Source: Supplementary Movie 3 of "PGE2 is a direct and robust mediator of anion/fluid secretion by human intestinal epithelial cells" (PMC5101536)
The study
The authors grow organoids, three-dimensional cultures of intestinal epithelial cells, from patient biopsies under conditions that keep them stem/progenitor-like. They add endogenous mediators thought to act on anion and fluid transport, and follow organoid cross-section area as the readout.

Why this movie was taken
It is one of a set of time-lapses, each testing a different mediator. Here a human jejunal organoid, 3 days after passage, receives prostaglandin E2 (PGE2, 10-6 M), which acts through Gs-coupled receptors. The organoids in the study came mainly from uninflamed mucosa of Crohn's disease patients; the donor for this movie is not stated. It is a single phase-contrast view with no fluorescent marker, at 37 °C and 5% CO2. Images were taken every 1 min; the printed clock runs from 0 hr 00 min to 1 hr 00 min. The file has about 184 frames, so the time per frame is unsure, as is the exact moment of PGE2 addition. Scale bar 100 µm.

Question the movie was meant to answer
Does the organoid's size, shape or appearance change during an hour with PGE2, and if so, how and with what time course?

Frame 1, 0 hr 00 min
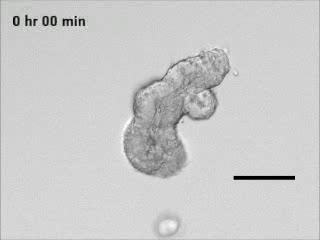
The organoid is a closed tube of human jejunal epithelium, one cell layer folded around a sealed lumen. In such cultures the apical membranes normally face the lumen and the basolateral membranes face the surrounding gel. Anion secretion in this tissue is known to work as a relay: basolateral NKCC1 loads the cell with chloride, apical CFTR lets it out into the lumen, and sodium and water follow. Because the lumen has no outlet, secreted fluid should stretch the wall, so cross-section area can report net secretion.

PGE2 tests the trigger for this relay. Its Gs-coupled receptors, probably EP4 and perhaps EP2, raise cAMP, and PKA then opens CFTR. The same cAMP could also change cell shape or junctional tension, which area alone would not separate from secretion.

At the start the organoid looks unstimulated, with little fluid inside. It is a bent, lobed body roughly 230 µm long with a rounded side bud about 50 µm across. The tissue is dense and granular, and only dark creases run along its axis, probably apical surfaces pressed close together around a slit-like lumen. The constrictions between lobes also suggest low internal pressure, leaving folded wall that could unfold if fluid enters.

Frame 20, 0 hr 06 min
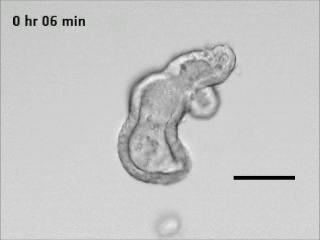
The epithelium is now filling its lumen, probably because PGE2-driven cAMP has opened apical CFTR and water is following chloride and sodium inward. The slit seen earlier is already roughly 40 µm wide in the lower lobe by 1 min, then widens at a falling pace to about 70 µm. Such a quick start fits gating of transporters already in place, not new gene expression, although the exact moment of PGE2 addition is unknown.

In the first minute the outer outline hardly changes, so the earliest room comes from the wall, and area under-reports it. After that the outline grows as well: its area is about a quarter larger by 6 min, and only a small part of this can be edge blur from a focus shift. The wall still gives most of the lower lobe's room, thinning at the lower end from roughly 30–35 to 18 µm as the columnar cells are stretched and flattened. Cell shrinkage from chloride and water loss could add to this.

The lobe constrictions persist, so pressure has not yet rounded the organoid. Dark clumps in the lower lumen are probably shed cells or mucus.

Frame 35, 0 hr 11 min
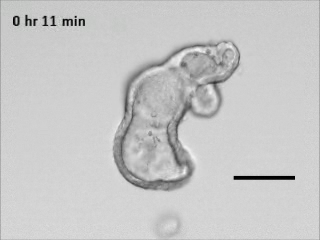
The epithelium keeps secreting, and net fluid entry still outpaces any leak or reabsorption: the lower lumen widens steadily from about 66 to 82 µm, with no pause or collapse. The tight junctions are therefore retaining fluid well enough for pressure to build, and CFTR-dependent chloride exit, if that is the driver, is being sustained, probably with NKCC1 reloading the cells.

The share of room taken from the wall is falling. The outline keeps growing at nearly its earlier pace, and the lower lobe's outer width gains roughly 10 µm, more than half the luminal gain, while its wall thins only to about 14–15 µm. Cross-section area is thus becoming a better secretion readout.

The upper pocket also enlarges and rounds, and a small second cavity, nearly 20 µm across, becomes distinct in the tip beyond it. Secretion therefore runs the whole length of the body. The side bud stays near 50 µm; it may be stiffer, secrete less or connect poorly to the main lumen. The concave flank and lobe constrictions persist, so some folded wall remains in reserve.

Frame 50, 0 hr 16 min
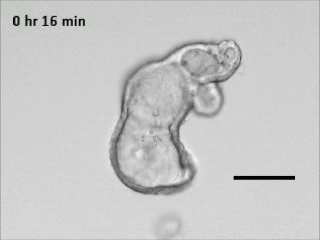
The epithelium is still secreting, with no sign of a plateau. The lower lumen widens gradually from about 85 to 98 µm, only slightly slower than in the previous five minutes. A larger cavity needs more fluid for each added micrometre, so total fluid entry has probably not fallen, as expected if cAMP is holding CFTR open and NKCC1 keeps reloading chloride.

The neck between the lower and middle lobes now yields too: its lumen opens by roughly 8–10 µm, which fits one continuous cavity sharing its pressure. The middle lobe bulges outward and the lower lobe's outer wall thins from about 14–15 to 12 µm, so cells there are probably still being stretched. The concave flank remains, sharpened to a kink where the lobes on either side swell, so this wall may be stiffer or folded.

The upper pocket enlarges too, by a bit more than a tenth in area. A wall line now sets it off from the middle lobe, where at 6 min the two lumens looked continuous, so it may be partly closed off, although one focal plane cannot show a hidden opening. The side bud is carried outward without clearly growing, so it probably receives little of the fluid.

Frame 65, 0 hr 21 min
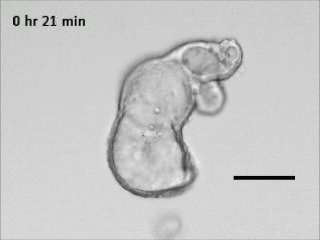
The epithelium is still secreting fluid faster than it loses it, and the organoid is now becoming one distended sac. The lower lumen widens gradually from about 98 to 110 µm, close to its earlier pace. Relaxation of the wall could ease this expansion, but a growing sealed cavity still needs water to enter. Continued cAMP-driven chloride exit through CFTR remains the likely source, though phase contrast cannot identify the channel.

The neck opens by another 10–13 µm, and the middle lobe broadens by a similar amount. The concave flank, which seemed resistant earlier, now moves outward and its kink begins to open, while the crease across the neck fades. Reserve folds are probably being pulled flat, though a slight focus change could contribute to the fading. The lower outer wall thins only slightly, to roughly 10 µm, so unfolding and stretching probably share the load.

The upper pocket and side bud scarcely enlarge, so distension remains regional.

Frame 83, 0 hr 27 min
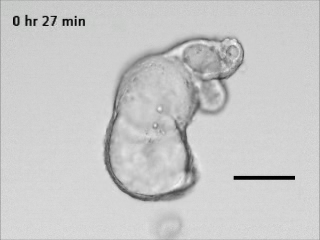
The epithelium is still secreting, nearly half an hour in, with no plateau. The lower lumen widens smoothly from about 110 to 122 µm, now about 2 µm per minute and slower than in the first 20 minutes. The volume behind it tells a different story: if the sac is as deep as it is wide, it gains nearly a third in these six minutes, about as much fluid per minute as before. So reabsorption, leak or back-pressure is not yet visibly limiting filling, and cAMP signalling has probably not desensitised much.

Unfolding now supplies much of the room: the neck opens by a further 14–16 µm, its fastest so far, the middle lobe broadens by a similar amount, and the concave flank shifts outward and straightens. A faint curved crease still spans the neck, so the fold is only partly flattened. The lower outer wall thins slightly to about 8–9 µm, close to the limit of what this image can resolve.

The upper pocket is displaced and grows only a few per cent in area, and the side bud does not grow. This supports poor fluid connection or locally weak secretion.

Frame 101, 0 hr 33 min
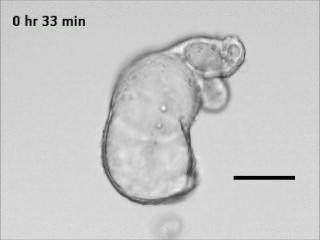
The epithelium continues to secrete into its lumen with no pause or reversal, so fluid entry still exceeds loss beyond half an hour. The lower lumen widens smoothly from about 122 to 131 µm, some 1.5 µm per minute against 2 before. This continues a gradual slowing and does not establish falling secretion: the sac is larger, so each micrometre takes more fluid, and its estimated volume rises by about a fifth, a similar amount per minute. The neck also opens faster than the lower lobe, by roughly 15–18 µm, and the middle lobe broadens by about 13 µm.

A shared pressure would probably favour this redistribution: the narrow neck still has folded wall to give up, while the lower lobe is already stretched. The outer flank straightens and the concave flank moves outward, but a kink and a faint crease across the neck show that unfolding remains incomplete. The lower wall is now too thin to measure further thinning reliably.

The upper pocket and side bud are again displaced with little growth. The sustained filling fits persistent cAMP-driven chloride secretion, although wall relaxation could be making expansion easier.

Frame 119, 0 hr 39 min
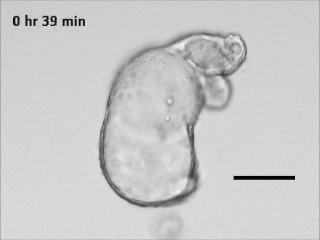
The epithelium is still secreting in net terms at almost 40 minutes: the lower lumen widens smoothly from about 131 to 141 µm, with no plateau or collapse. It keeps the pace of the previous six minutes, about 1.5 µm per minute. The main sac also lengthens by roughly 10 µm, so the tissue is not simply trading length for width, and its estimated volume rises by nearly a fifth, close to the earlier amount per minute. Both fit sustained cAMP-driven chloride exit, probably through CFTR, with tight junctions still holding the fluid.

The wall continues to release its folded reserve. The neck broadens by about 9–11 µm, less than before, and the middle lobe also broadens. At the concave flank, the spur of infolded epithelium shortens back toward the outer wall and the kink opens, while the crease across the neck fades further. This makes real unfolding more likely than focus alone.

The upper pocket is displaced and grows slowly, to about a seventh more area than at 16 min. The side bud shows no clear growth, so most of the swelling remains regional.

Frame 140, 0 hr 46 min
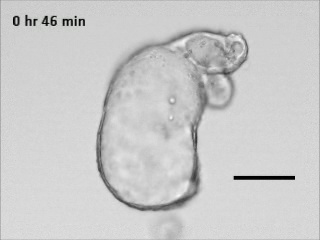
The epithelium is still secreting in net terms at 46 minutes, though the lower lumen now widens a little more slowly, from about 141 to 149–150 µm, or some 1.3 µm per minute against about 2 at the half-hour. Fluid entry need not have fallen: a larger cavity needs more volume per added micrometre, and the estimated volume gain per minute is unchanged. Because the same cells are stretched over more surface, flux per cell is a better guide than flux per wall area, and it has probably changed little. Rising wall tension or leak could also contribute.

The neck still opens by roughly 10 µm, the middle lobe broadens by a similar amount, and the sac lengthens by about 11 µm. Its concave flank is nearly straight below a shrinking kink, and the crease is barely visible, so the folded reserve is running down. A thick wedge persists at the lower corner, probably taller or stiffer epithelium.

The upper pocket is still filling, though slowly: its area is about a fifth larger than at 16 min, a much smaller gain than the main sac's. The side bud shows no clear growth.

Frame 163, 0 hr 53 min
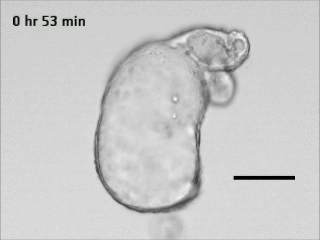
The epithelium is still secreting in net terms at 53 minutes, and the slowing seen last time has not deepened. The lower lumen widens smoothly from about 150 to 158 µm, roughly 1.2 µm per minute, and the main sac lengthens by another 11 µm or so. If its depth swells like its width, volume rose by roughly 15% in seven minutes, so net fluid entry has probably not fallen. This weakens the idea that leak, wall tension or fading cAMP signalling is now limiting, although depth is unseen.

The expansion is becoming more even. The neck gains about 11 µm and the middle lobe about 9 µm, both somewhat less than before, probably because little folded wall remains; only a shallow kink interrupts the concave flank. The thick wedge at the lower corner narrows slightly, suggesting that this tissue is also starting to stretch. The upper pocket and side bud are carried outward without clear growth.

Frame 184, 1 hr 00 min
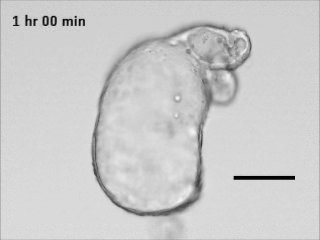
The epithelium is still secreting in net terms when the hour ends. The lower lumen widens smoothly from about 158 to 166 µm, at roughly 1.1 µm per minute, and the main sac lengthens by roughly 9 µm. If depth follows width, volume rose by about another tenth, which may be slightly less fluid per minute than before. Secretion may therefore be easing, or tension and leak may be rising, but the drop is close to measurement error and there is no plateau. The neck and middle lobe each gain about 8 µm, matching the lower lobe, so swelling of the main sac is now nearly uniform, probably because little fold remains beyond the shallow flank kink. The lower wedge stays thicker than its neighbours. The upper pocket ends a little over a quarter larger in area than at 16 min, and the side bud has only been displaced.

Over the hour, a slit-like lumen became a thin-walled sac by quick opening, wall thinning, unfolding and then stretch, without plateau or visible rupture. This fits sustained PGE2-cAMP-CFTR secretion, but one organoid without vehicle or transport inhibitors cannot prove PGE2 dependence or identify the channel.

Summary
The organoid is a sealed tube of jejunal epithelium. In this tissue, Gs-coupled PGE2 receptors are known to raise cAMP, which opens apical CFTR. NKCC1 reloads the cells with chloride, and sodium and water follow chloride into the lumen. Because the lumen has no outlet, net secretion inflates it. Other work supports this route: PGE2-containing stromal medium swells intestinal organoids in a CFTR-dependent way, in mouse through EP4, not EP2 (PMC10423710).

At 0 min the lumen was a slit inside thick, folded epithelium. It was already open by 1 min and about 70 µm across in the lower lobe by 6 min, with most of that room coming from wall thinning. The outline barely changed in the first minute, then grew quickly, to about a quarter more area by 6 min. Between 11 and 46 min the neck opened, and the concave flank straightened from about 16 min as folded wall was pulled out. By 60 min the lower lumen reached about 166 µm, the lower outer wall was too thin to measure reliably, and lower and middle lobes formed one sac. Widening slowed from about 3 to about 1 µm per minute. If the sac is as deep as it is wide, the volume gained per minute stayed nearly constant from 16 to 53 min and perhaps eased at the end. The upper pocket grew much less and the side bud hardly at all.

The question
Yes: this organoid swells strongly, changing from a dense, lobed tube to a thin-walled sac. Total cross-section area increases about 2.7-fold: roughly 1.3-fold at 6 min, 1.65-fold at 16 min, 1.9-fold at 27 min, 2.4-fold at 46 min. Area growth is fastest in the first 11 min, then slows gradually without plateau, reversal or rupture through 1 hr 00 min.

The movie clearly answers how size, shape and appearance changed, but only partly answers whether PGE2 caused it. It has no pre-treatment baseline, vehicle control or inhibitor, and the addition time is uncertain. The companion movies help a little: an organoid given bradykinin barely changed over the same hour and one given serotonin grew only about a tenth, while one given acetylcholine reached about 1.5-fold and levelled off. Imaging for an hour therefore does not by itself inflate every organoid, but these are single, differently shaped organoids, not matched controls. Secretion through CFTR is the likely mechanism, but it is inferred. The final size is also unknown.

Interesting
1. The upper pocket looks continuous with the main lumen at 6 min, but a wall line divides them by about 16 min. From then it gains only a little over a quarter in area while the main sac roughly doubles; a smaller cavity in its tip grows slightly and the side bud hardly at all. They may have separate lumens, narrow openings, weaker secretion or stiffer walls, and the bud could even be a neighbouring organoid. The difference is clear; its cause is uncertain. Luminal dye injection would test connection, and CFTR and EP4 staining would test secretory capacity.

2. In the first minute the lumen opens to roughly 40 µm while outline area grows only about 2%, so area misses the start of filling. Thinning probably combines cell stretch with some volume loss. I am fairly sure of this short delay, less of its cause. Confocal imaging of labelled membranes could measure cell and lumen volumes, with and without bumetanide or a CFTR inhibitor.

3. A thick wedge persists at the lower corner while neighbouring wall thins. It could be a crypt-like, contractile or taller cell group, or wall seen obliquely. Its persistence is clear, its identity a guess. Three-dimensional imaging, then LGR5, Ki67 and phospho-myosin labelling, would distinguish these.

